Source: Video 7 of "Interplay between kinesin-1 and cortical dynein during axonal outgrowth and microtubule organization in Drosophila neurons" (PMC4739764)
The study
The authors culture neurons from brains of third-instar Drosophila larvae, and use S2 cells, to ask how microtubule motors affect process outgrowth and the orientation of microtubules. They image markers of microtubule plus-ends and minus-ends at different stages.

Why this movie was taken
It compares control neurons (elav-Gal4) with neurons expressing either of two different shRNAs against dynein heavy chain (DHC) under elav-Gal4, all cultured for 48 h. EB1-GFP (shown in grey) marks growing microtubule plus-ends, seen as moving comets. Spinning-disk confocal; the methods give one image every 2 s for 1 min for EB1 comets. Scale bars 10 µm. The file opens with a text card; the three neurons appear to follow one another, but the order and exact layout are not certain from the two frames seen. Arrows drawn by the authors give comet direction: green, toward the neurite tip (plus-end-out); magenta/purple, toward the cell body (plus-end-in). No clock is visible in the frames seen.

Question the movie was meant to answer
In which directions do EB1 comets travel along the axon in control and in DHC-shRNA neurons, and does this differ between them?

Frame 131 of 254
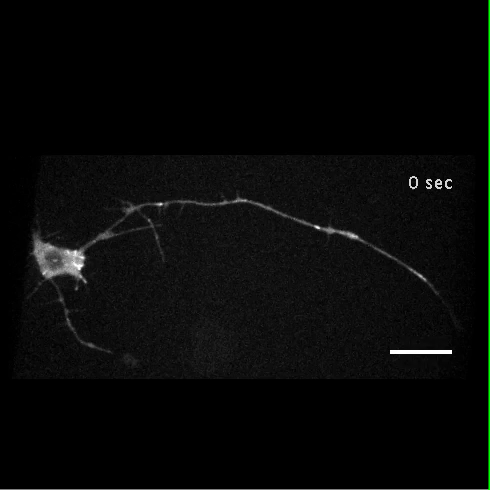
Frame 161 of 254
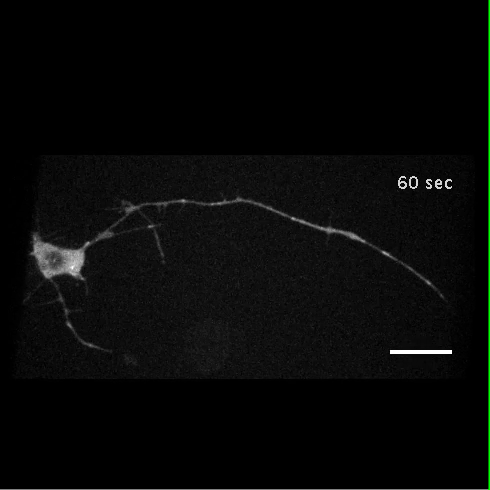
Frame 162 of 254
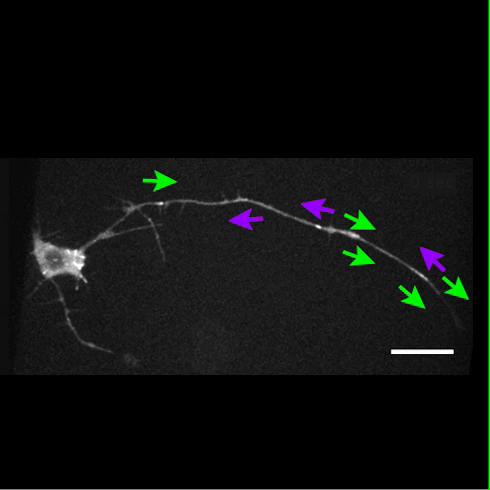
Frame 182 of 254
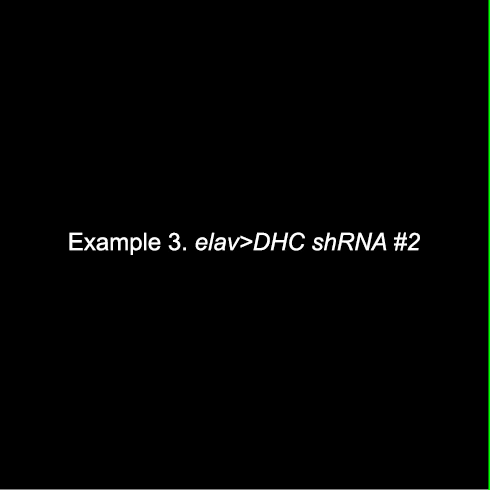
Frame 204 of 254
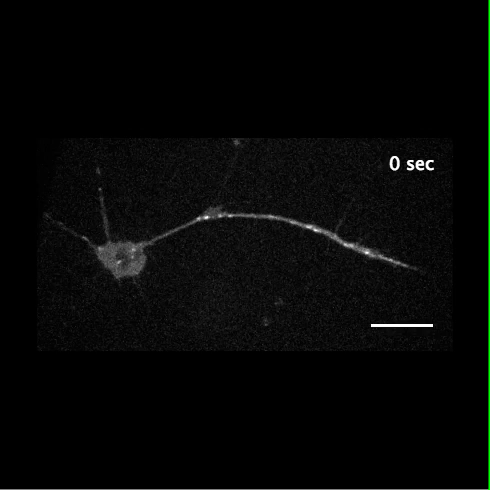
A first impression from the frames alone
Reversed microtubules may form polarity domains (out, in, out) rather than a random mixture, with a divergence point in the distal half of both axons. Seen in frames: in both knockdown axons the authors' most somaward arrow is outward, inward arrows dominate mid-axon, and outward arrows dominate near the tip. The switch from inward to outward lies at a local thickening roughly two thirds to three quarters of the way along the soma-to-tip line (rough contact-sheet estimate). Exceptions exist: one inward arrow near the tip with shRNA #1, one outward arrow just beyond the proximal swelling with shRNA #2, and comets running both ways inside the distal widening. Established knowledge: failed clearance alone gives no obvious reason for one shared divergence point. Inference: a distal bipolar nucleation site, or a pool of sliding microtubules centred there, could produce diverging arrays. The notes considered nucleation in each cell separately but not this shared spatial pattern.

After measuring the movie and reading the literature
Microtubule polarity domains without dynein: not established
In two of two dynein-depleted fly axons growing microtubule ends run both ways along most of the axon, but the proposed ordered out-in-out zones cannot be told from chance in either axon, and two untreated young axons show a similar layout.

Needed tests that cannot be run come first: many knockdown axons scored blind by position, and a nucleation marker. With one axon per shRNA, no claim about dynein loss in general is possible.

Dynein normally clears wrongly oriented microtubules from fly axons. The first reader proposed that, without it, reversed microtubules form ordered domains diverging from one distal site. The authors' arrows do look that way. Whole-axon kymographs show a more mixed picture. In 2 of 2 knockdown axons comets run both ways; in 0 of 2 can the out-in-out order be told from shuffled headings in the main test (13 of 15 tracks, p=0.64; 15 of 19, p=0.20). In shRNA #1 headings alternate. In shRNA #2 the middle is inward, but the distal widening has comets crossing both ways. A perfect pattern would have been detected; a blurred one might not.

Pooling both axons gives a weak distal excess of outward comets: 12 of 16 beyond 0.6 of axon length, against 5 of 16 in the shaft. It depends on choices: p is 0.013 by starting points, about 0.04 by midpoints, and 0.26 by midpoints when only well-supported tracks are kept. Tracks were picked by hand. An automatic tracker failed on synthetic data and is not used.

The thickening does not mark a common switch: it lies just beyond the switch in one axon and is itself mixed in the other.

In Video 6, 2 of 2 undepleted young axons have a similar layout, 18 of 19 pooled tracks fitting (p=0.006), although this falls to p=0.064 by starting points. The paper's Fig 2A even marks inward comets near the 4 h tip. The layout is thus not unique to dynein loss. The simplest account, which is inference, is that knockdown axons keep an immature mixture because clearing fails. A random mixture is nearly as likely.

The source reports the mixed orientation and shows these neurons in Fig 2C, plotting whole-axon fractions only. The nearest later paper opened, Jakobs et al. 2022, measures orientation along young fly axons and finds outward growth favoured near the tip, with dynein sliding contributing in simulations. What is left as new is only the possibility that this tip bias survives dynein depletion. Two axons do not establish it; re-scoring the 75 knockdown axons behind Fig 2D by position could.

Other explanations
1. Position-independent mixture, with zones read into few arrows. For: neither axon differs from shuffles. Against: pooled p of 0.013-0.047 in most, not all, versions. About 0.4; hard to separate from the best explanation.

2. Distal bipolar nucleation site or sliding pool at a thickening. For: in #1 comets diverge near x=262-284 px, close to the thickening's proximal flank. Against: tracks cross instead of radiating from one point; #2's widening is mixed; 2 of 2 undepleted young axons also have diverging tracks near mid-axon. No nucleation or minus-end marker was imaged with EB1. About 0.05.

3. Templating, where new microtubules copy their neighbours, giving locally uniform stretches at random places. For: purely inward 0.35-0.54 in #2; templating alone makes individual simulated axons dominated by either polarity. Against: runs tests not significant. About 0.05; untested.

4. Imaging artefact as source of bidirectional motion. Against: long slanted high-contrast tracks both ways, no repeated frames in the knockdown clips. Under 0.02.

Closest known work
PMC9550224 (Jakobs et al. 2022; opened; Fig 5D known from legend and text, not viewed). Same: cultured Drosophila larval neurons, EB1-GFP kymographs, orientation along normalised axon length at 4 and 24 h, outward growth favoured near tip. Differs: the passages read show no dynein heavy chain knockdown profile. Left as new: only a possible position profile in DHC-RNAi axons, which two axons do not establish.

PMC4739764 (source; opened): mixed orientation and whole-axon fractions in these neurons.

PMC4639704 (opened, passages): simulations in which motors sort opposite microtubules; no comet positions in cells.

PMC7394546, PMC7375809 and PMC4947180: search openings only, not opened; nucleation at somatic Golgi, growth-cone organising centre, and augmin.

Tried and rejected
Shared divergence at thickenings: rejected for lack of agreement between the two axons. Runs and out-in-out shuffles: not significant per knockdown axon. Pooled bias: survives 4 of 5 shuffle runs below 0.05, fails for well-supported mid positions, p=0.26. Energy filter: control passed, knockdowns show alternation or a mixed distal zone; for 4 h and 21 h it is positive through 0.5-0.9 but unreliable at moving tips. Automatic track detector: control failed, discarded. Video 7 control kymograph: comets faint against a bright shaft, a few inward-looking tracks, so not scored. Young axons per neuron: mixed significance.

